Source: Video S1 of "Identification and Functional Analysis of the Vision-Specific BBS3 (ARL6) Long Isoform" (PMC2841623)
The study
The authors compare two transcripts of the Bardet-Biedl syndrome gene BBS3 (ARL6), a shorter form and a long form (BBS3L), using morpholino knockdown and RNA rescue in zebrafish and a mutant mouse. One of their tests is a behavioural assay of vision in zebrafish larvae.

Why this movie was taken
It shows the vision startle assay on a wild-type larva, as the reference for knockdown animals. One 5-day-old larva, light-adapted for 1 hour beforehand, is filmed live in white transmitted light; there is a single panel and no fluorescent marker. A shutter between the lamp and the animal is closed and reopened abruptly (about 1 s); dark frames are when the light is off. In the full assay this is done five times, 30 s apart, and behaviour within 1 s of each stimulus is scored. The video is described as real-time; the frame interval and scale are not stated, and no clock or scale bar is visible in the two frames seen.

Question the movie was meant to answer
What does a wild-type larva do, if anything, when the light changes abruptly, and when does it do so relative to the dark frames?

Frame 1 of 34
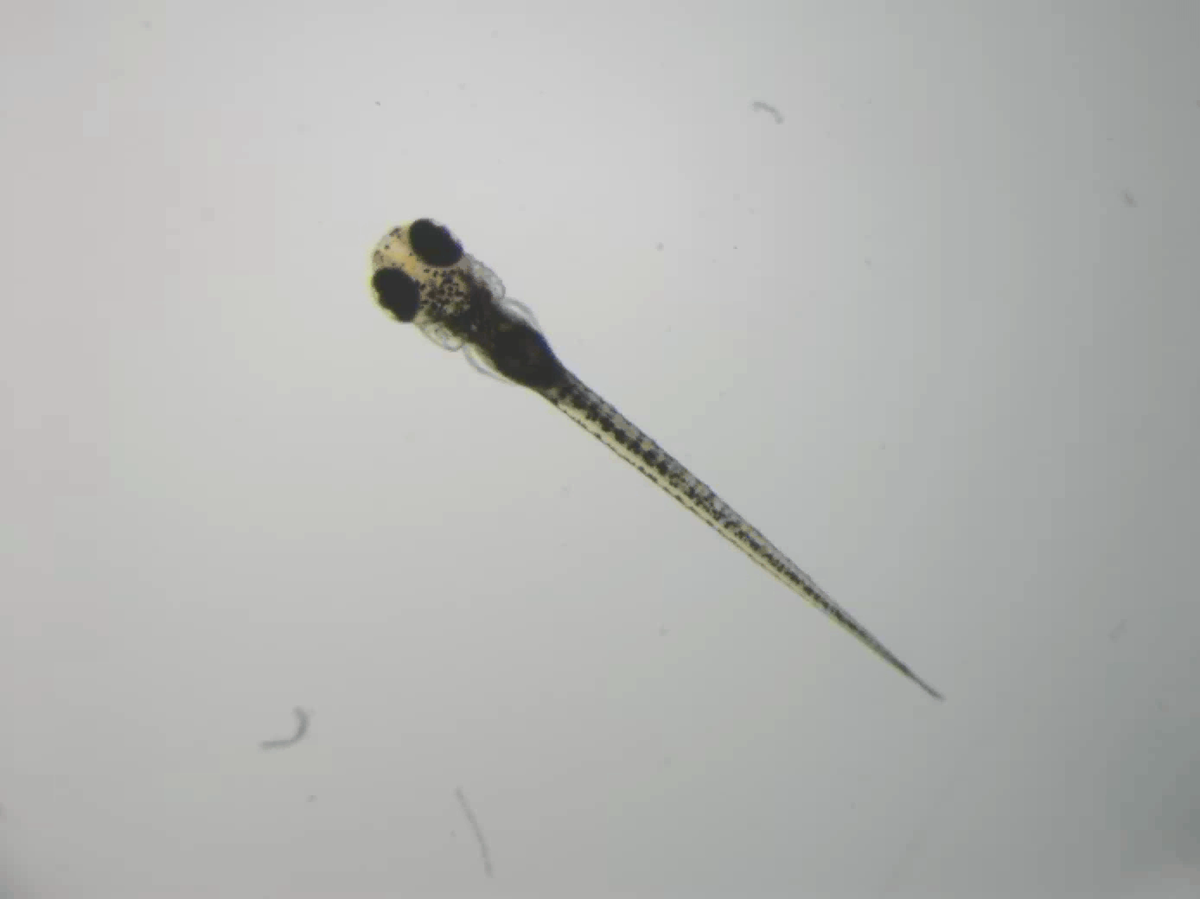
The larva is resting under steady light, its visual escape circuit intact but not yet challenged. Seen from above, it holds its trunk and tail straight, with no bend to suggest a turn or swim stroke, and its pectoral fins lie back along its flanks. A single frame cannot exclude slow drift.

Both eyes are large and densely pigmented, as expected at 5 days, when zebrafish vision is known to be functional and mostly cone-driven. In light, phototransduction keeps photoreceptors hyperpolarised. Sudden darkness depolarises them and raises their glutamate release, which excites OFF bipolar cells and then ganglion cells projecting to the brain. Reticulospinal neurons in the hindbrain carry the command to spinal motor neurons, and the segmented trunk muscle bends the body.

The shutter will test this whole chain, so movement is only an indirect readout of sight. The link to BBS3 is the photoreceptor outer segment, a modified cilium: ARL6 is a small GTPase that recruits the BBSome, which traffics ciliary membrane proteins. The melanophores on the head look like compact spots, which would fit light adaptation, since larvae use retinal input to gather their pigment, though this is only suggestive. This posture is the baseline for judging any response.

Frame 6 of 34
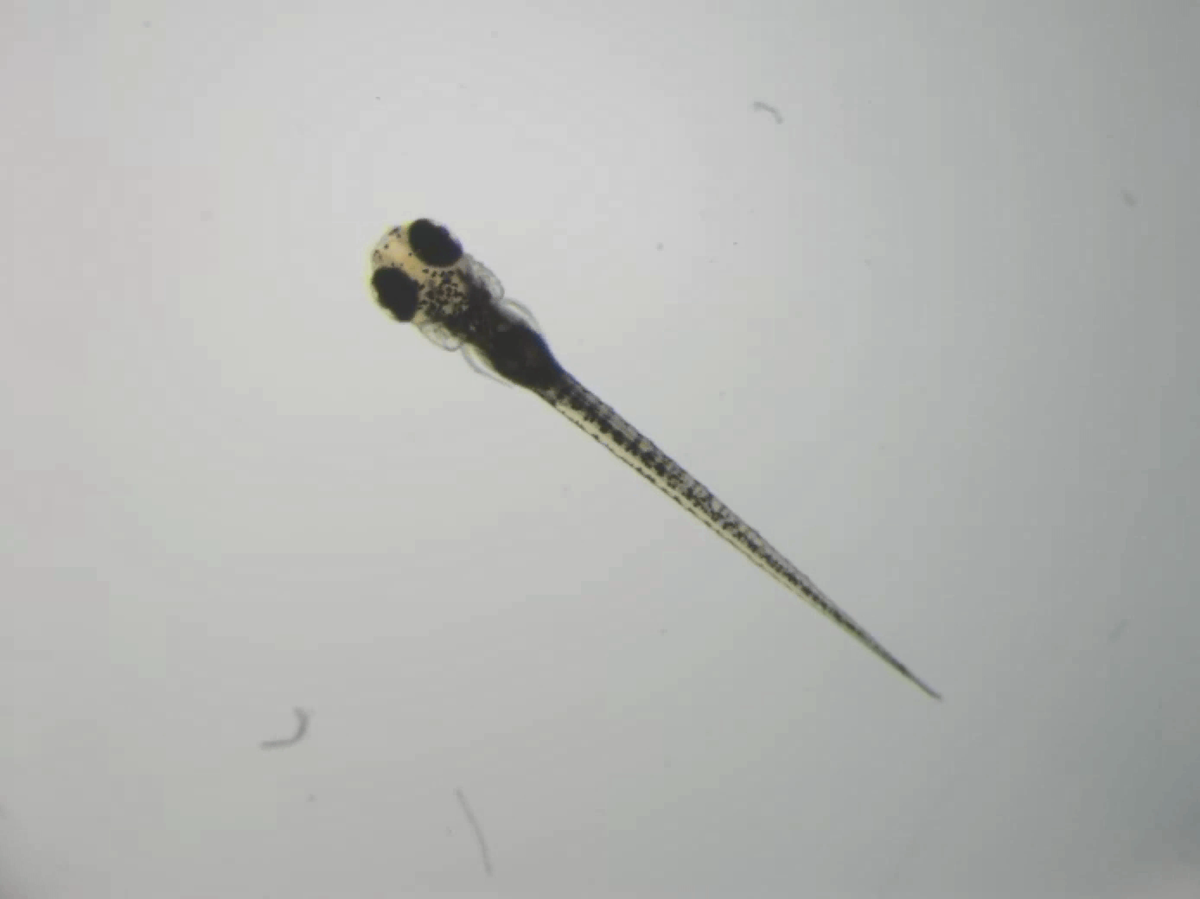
The larva stays at rest under constant light, and its swimming circuit produces no visible bout: head, trunk and tail tip keep the same position and heading. This answers the earlier doubt about drift, since the animal neither glides nor turns over these frames. Zebrafish larvae are known to swim in short bouts separated by pauses, so this is probably an ordinary pause, with the spinal circuits that drive trunk muscle inactive.

The pectoral fins stand slightly further off both flanks around frame 3, then lie back as before. If this is real fin movement, it is a small adjustment without propulsion, as the body does not shift, and it cannot be a light response because the shutter has not closed.

The stillness gives a clean but short baseline. Spontaneous bouts remain possible, so a later movement will implicate vision only if it closely follows the light change.

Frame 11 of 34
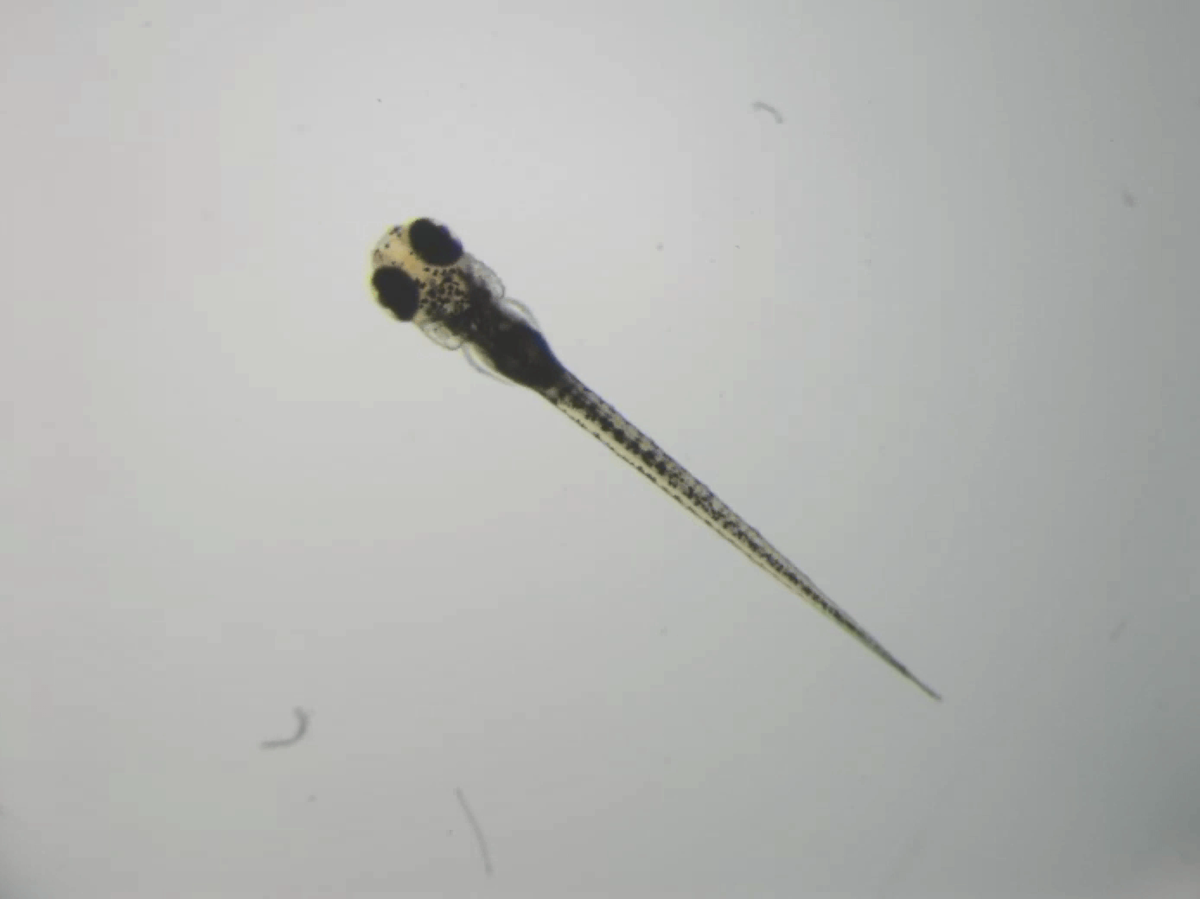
The larva is still pausing in steady light. Its head, trunk and tail tip have not moved since frame 6, so its spinal swimming circuits have produced no visible bout. The pectoral fins stay back along the flanks, and the slight fin movement suggested around frame 3 does not recur.

The animal also remains upright, both eyes showing evenly from above. At this age zebrafish are known to balance with vestibular input and, once it is inflated, the swim bladder, so this posture suggests a healthy resting fish, though stillness alone says nothing about whether it sees.

The light has not yet been interrupted, so the retina has had no abrupt change to report. With light-adapted photoreceptors, a steady background probably gives the escape pathway little drive. The longer quiet baseline makes a chance bout coinciding with the shutter somewhat less likely, but cannot rule one out.

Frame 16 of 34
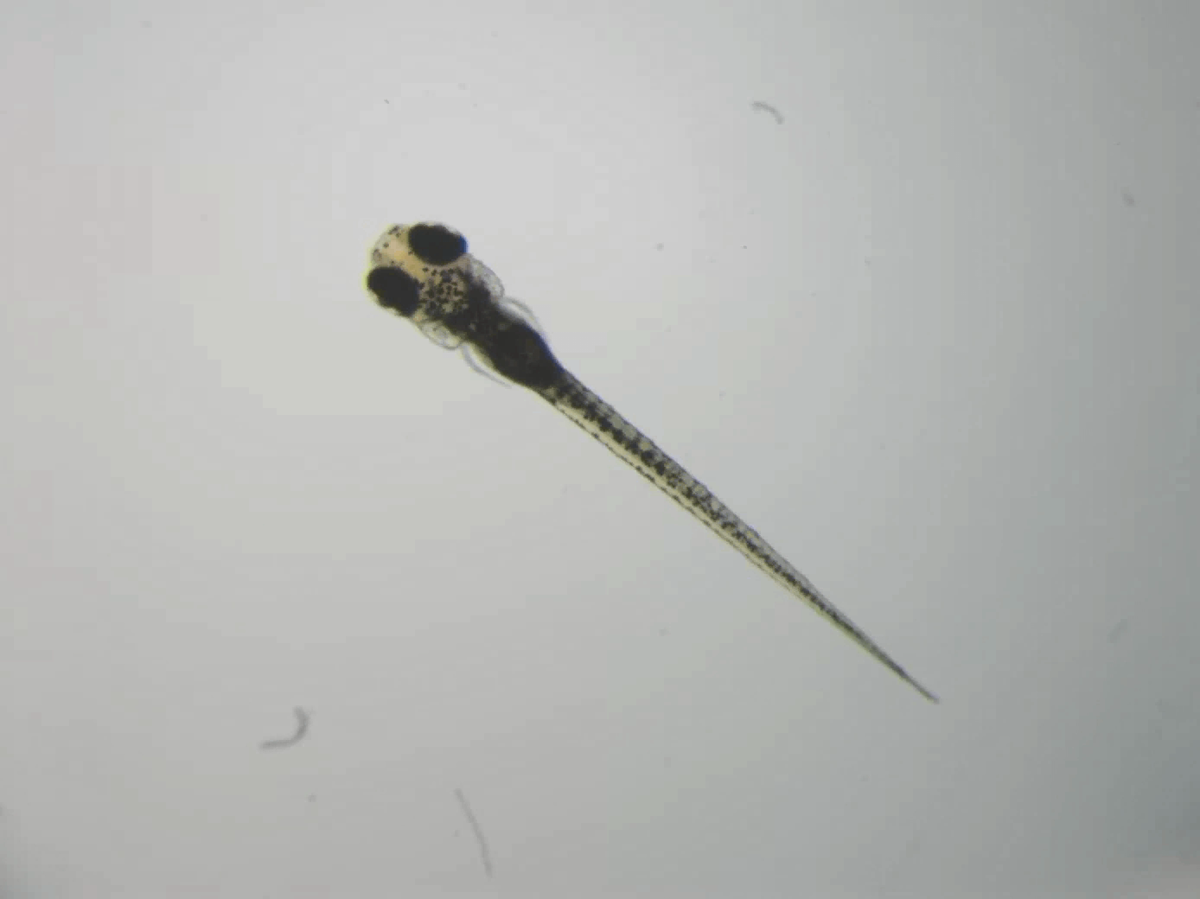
The larva makes a brief, spontaneous motor act under unchanged light without starting to swim. Between frames 13 and 14 both eyes rotate in the same sense, and they hold the new orientation through frame 16. This step-and-hold pattern fits a conjugate saccade, probably produced by a hindbrain burst command to the abducens and oculomotor motor neurons, then kept in place by integrator neurons. Zebrafish larvae are known to make such saccades spontaneously, even in darkness, so this shows a working oculomotor system, not proof of vision.

At frame 14 both pectoral fins swing well out from the flanks; by frame 15 they have largely folded back. The clearer excursion makes the smaller fin movement near frame 3 more likely to be real. The trunk stays straight and the tail shifts only very slightly, so there is no propulsive bout. Shared or coincident motor drive could explain the timing. With the shutter still open, none of this is a startle response, and small fin or eye movements alone should not count as one later.

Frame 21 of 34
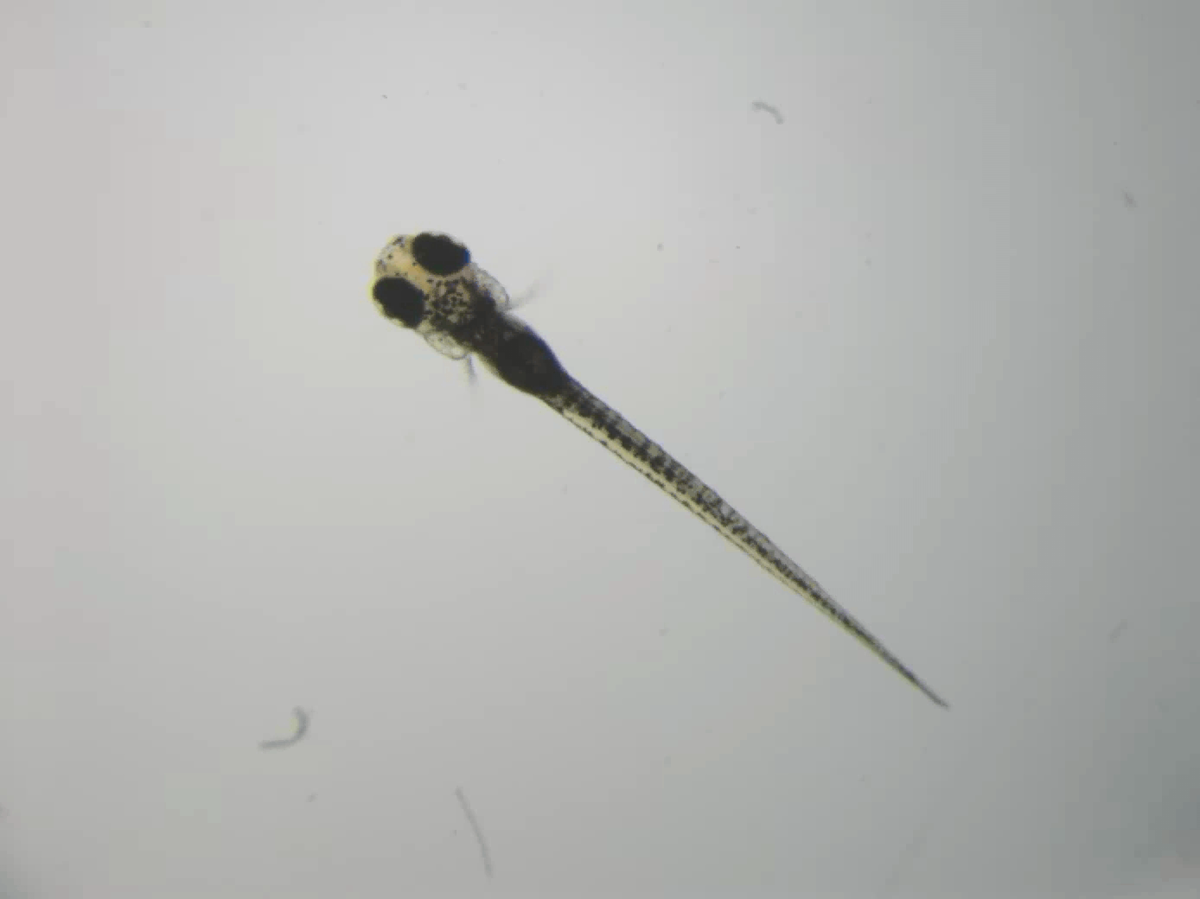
The larva comes through a spell of darkness without turning, and as the light returns it is beating its pectoral fins and has backed up slightly. Frames 17–20 are dark, so the shutter is closed and the animal cannot be seen; if this lasted about 1 s, frames are roughly a quarter second apart. In the first lit image, frame 21, the trunk is straight, the heading is within about a degree of that at frame 16, and the eyes still hold their rotated position. No large turn was therefore completed in the dark, although dark flashes are known to evoke large O-bend turns, on average after about 0.4 s (PMC8599482). A small movement would have gone unseen.

Both fins stand well out and are blurred, so they are moving during the exposure. The body lies tailward of its frame 16 position by about 1.4 percent of its length. Paired fins sweeping forward would push the animal backward, probably with little axial muscle involvement. This could be a first reaction to either light change, but fin beating also occurred in unchanged light, so its cause remains uncertain. The returning light should now hyperpolarise photoreceptors and excite ON bipolar cells, a second visual stimulus.

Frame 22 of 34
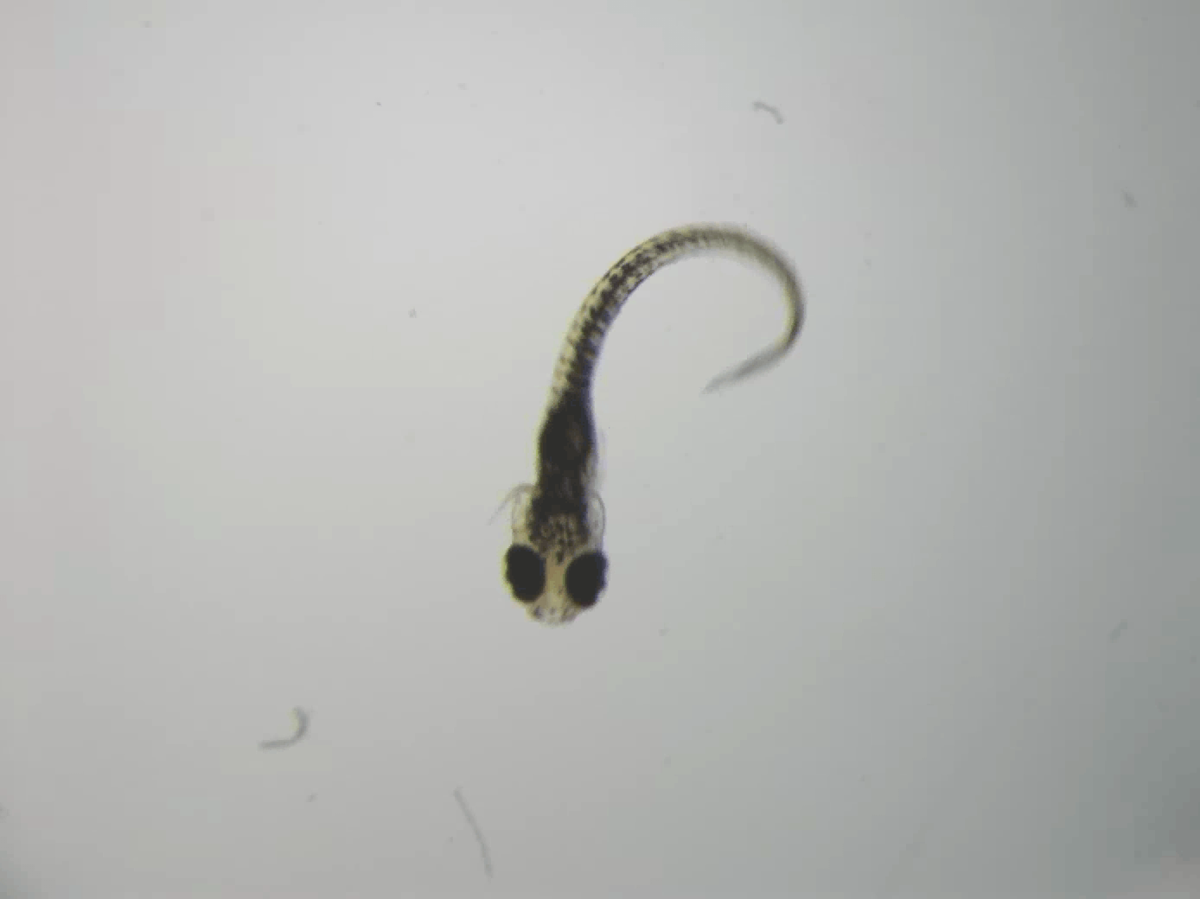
The larva now makes a vigorous turn just after the light has returned. Between frames 21 and 22, its head swings about 125 degrees to its left and its tail curls round on the same side, while the trunk near the swim bladder shifts much less. Axial muscle on the left has probably contracted powerfully along the tail, with commissural inhibition keeping the right side silent. The blurred tail tip shows that the stroke is unfinished.

The turn appears within two frame intervals of the shutter reopening, about half a second if the closure lasted 1 s. That timing fits a startle to light onset: light flashes evoke C-starts after about 0.18 s on average (PMC8599482). The deep bend and large reorientation instead resemble the O-bend to darkness, so a late response to the lights going off remains possible. The bend's speed is unresolved, so form alone cannot identify the bend type or show whether a Mauthner cell fired.

The fin beating at frame 21 may belong to the same command. In startles to sound, both fins usually open first in long-latency C-bends but stay folded in short-latency ones (PMC3281131). A spontaneous turn that happened to follow the stimulus is not excluded.

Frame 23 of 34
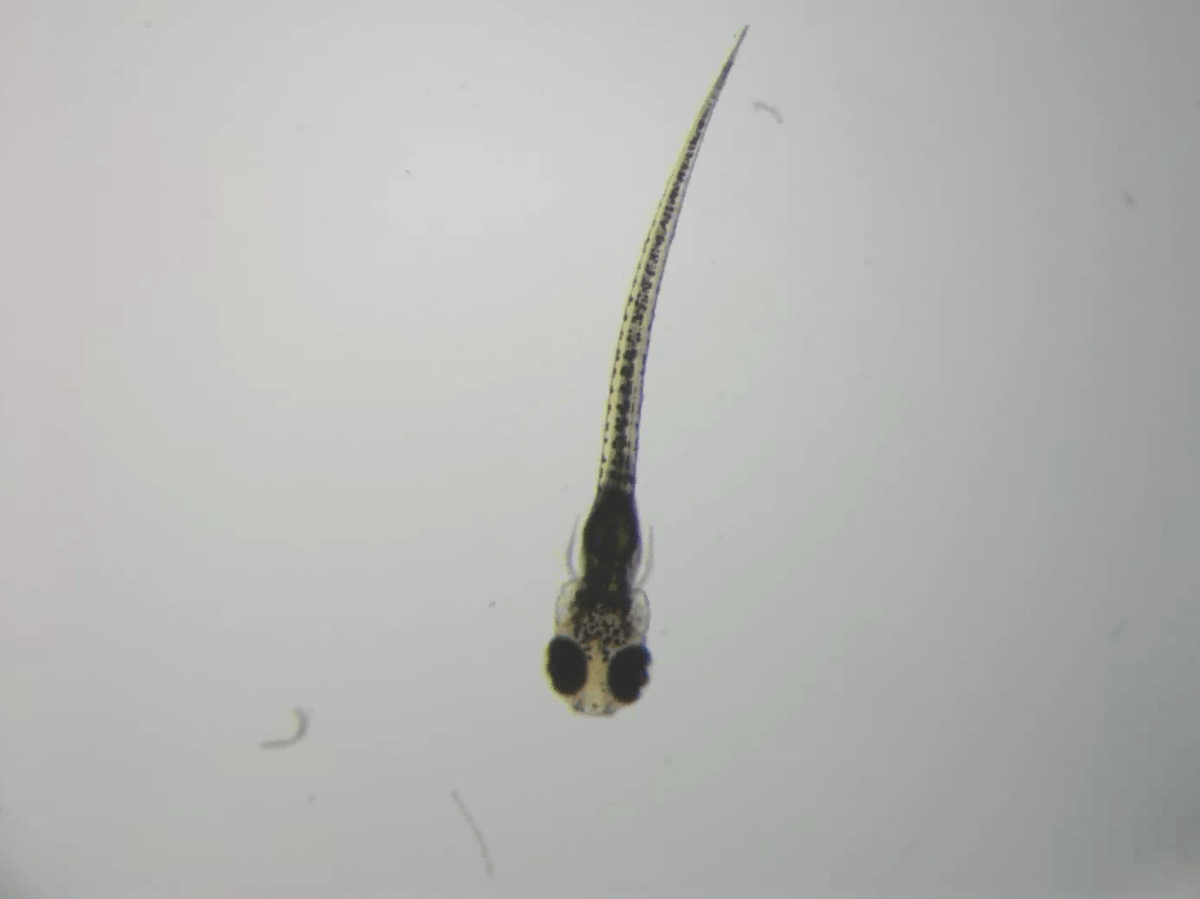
The larva has completed its turn and gained a little forward ground, leaving it almost straight with a new heading. Between frames 22 and 23 the tail uncurls from its deep left bend and the body advances by a bit over a tenth of its length, while the head keeps nearly the direction it had reached. The left axial muscle has probably relaxed as the right side contracted, so that the opening tail pushed water back. Passive recoil may have helped, and any overshoot to the right is unseen.

A slight left curve remains, but the tail is now sharp, so movement is slow or briefly stopped. The right pectoral fin, held out during the bend, has folded back like the left. In long-latency startles to sound, the fins are likewise known to fold back together as the tail makes its counter-bend (PMC3281131).

Bend and advance are thus over within about three frame intervals of the light's return, inside the 1 s window in which the assay scores a response. One large reorientation with modest propulsion fits a visually evoked turn, but a single trial cannot exclude a coincidence.

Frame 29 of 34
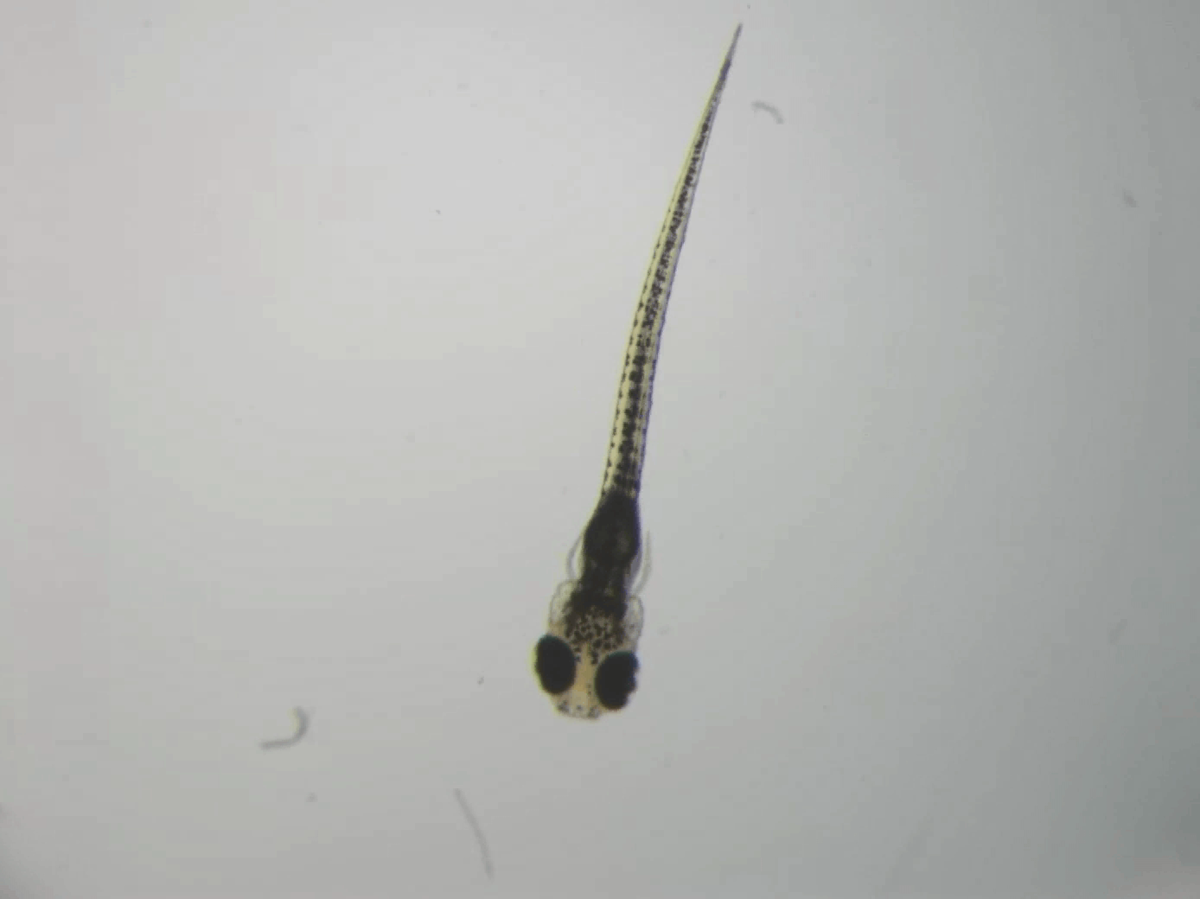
The larva has ended its bout and returned to rest, its body slowly straightening out of the turn. Between frames 23 and 29 the remaining left curve eases: the head swings about 6 degrees to the right, the tail tip moves slightly the same way and the mid-trunk shifts left, while the snout gains almost no forward ground. The change is largest in the first frame or two, then fades into small creeping shifts. This slowing pattern fits falling tension in the left axial muscle, with the notochord and skin recoiling against the water, rather than a new alternating tail stroke, though weak right-side contraction is possible.

Both pectoral fins stay folded and the tail stays sharp, so the swimming circuits show no further rhythmic output. The response was therefore one large turn with a short advance, not sustained swimming. Light remains on throughout this interval, so the settling follows no visible new stimulus. A brief reaction that stops while the light stays on suggests that the circuit answered the change in illumination rather than its steady level.

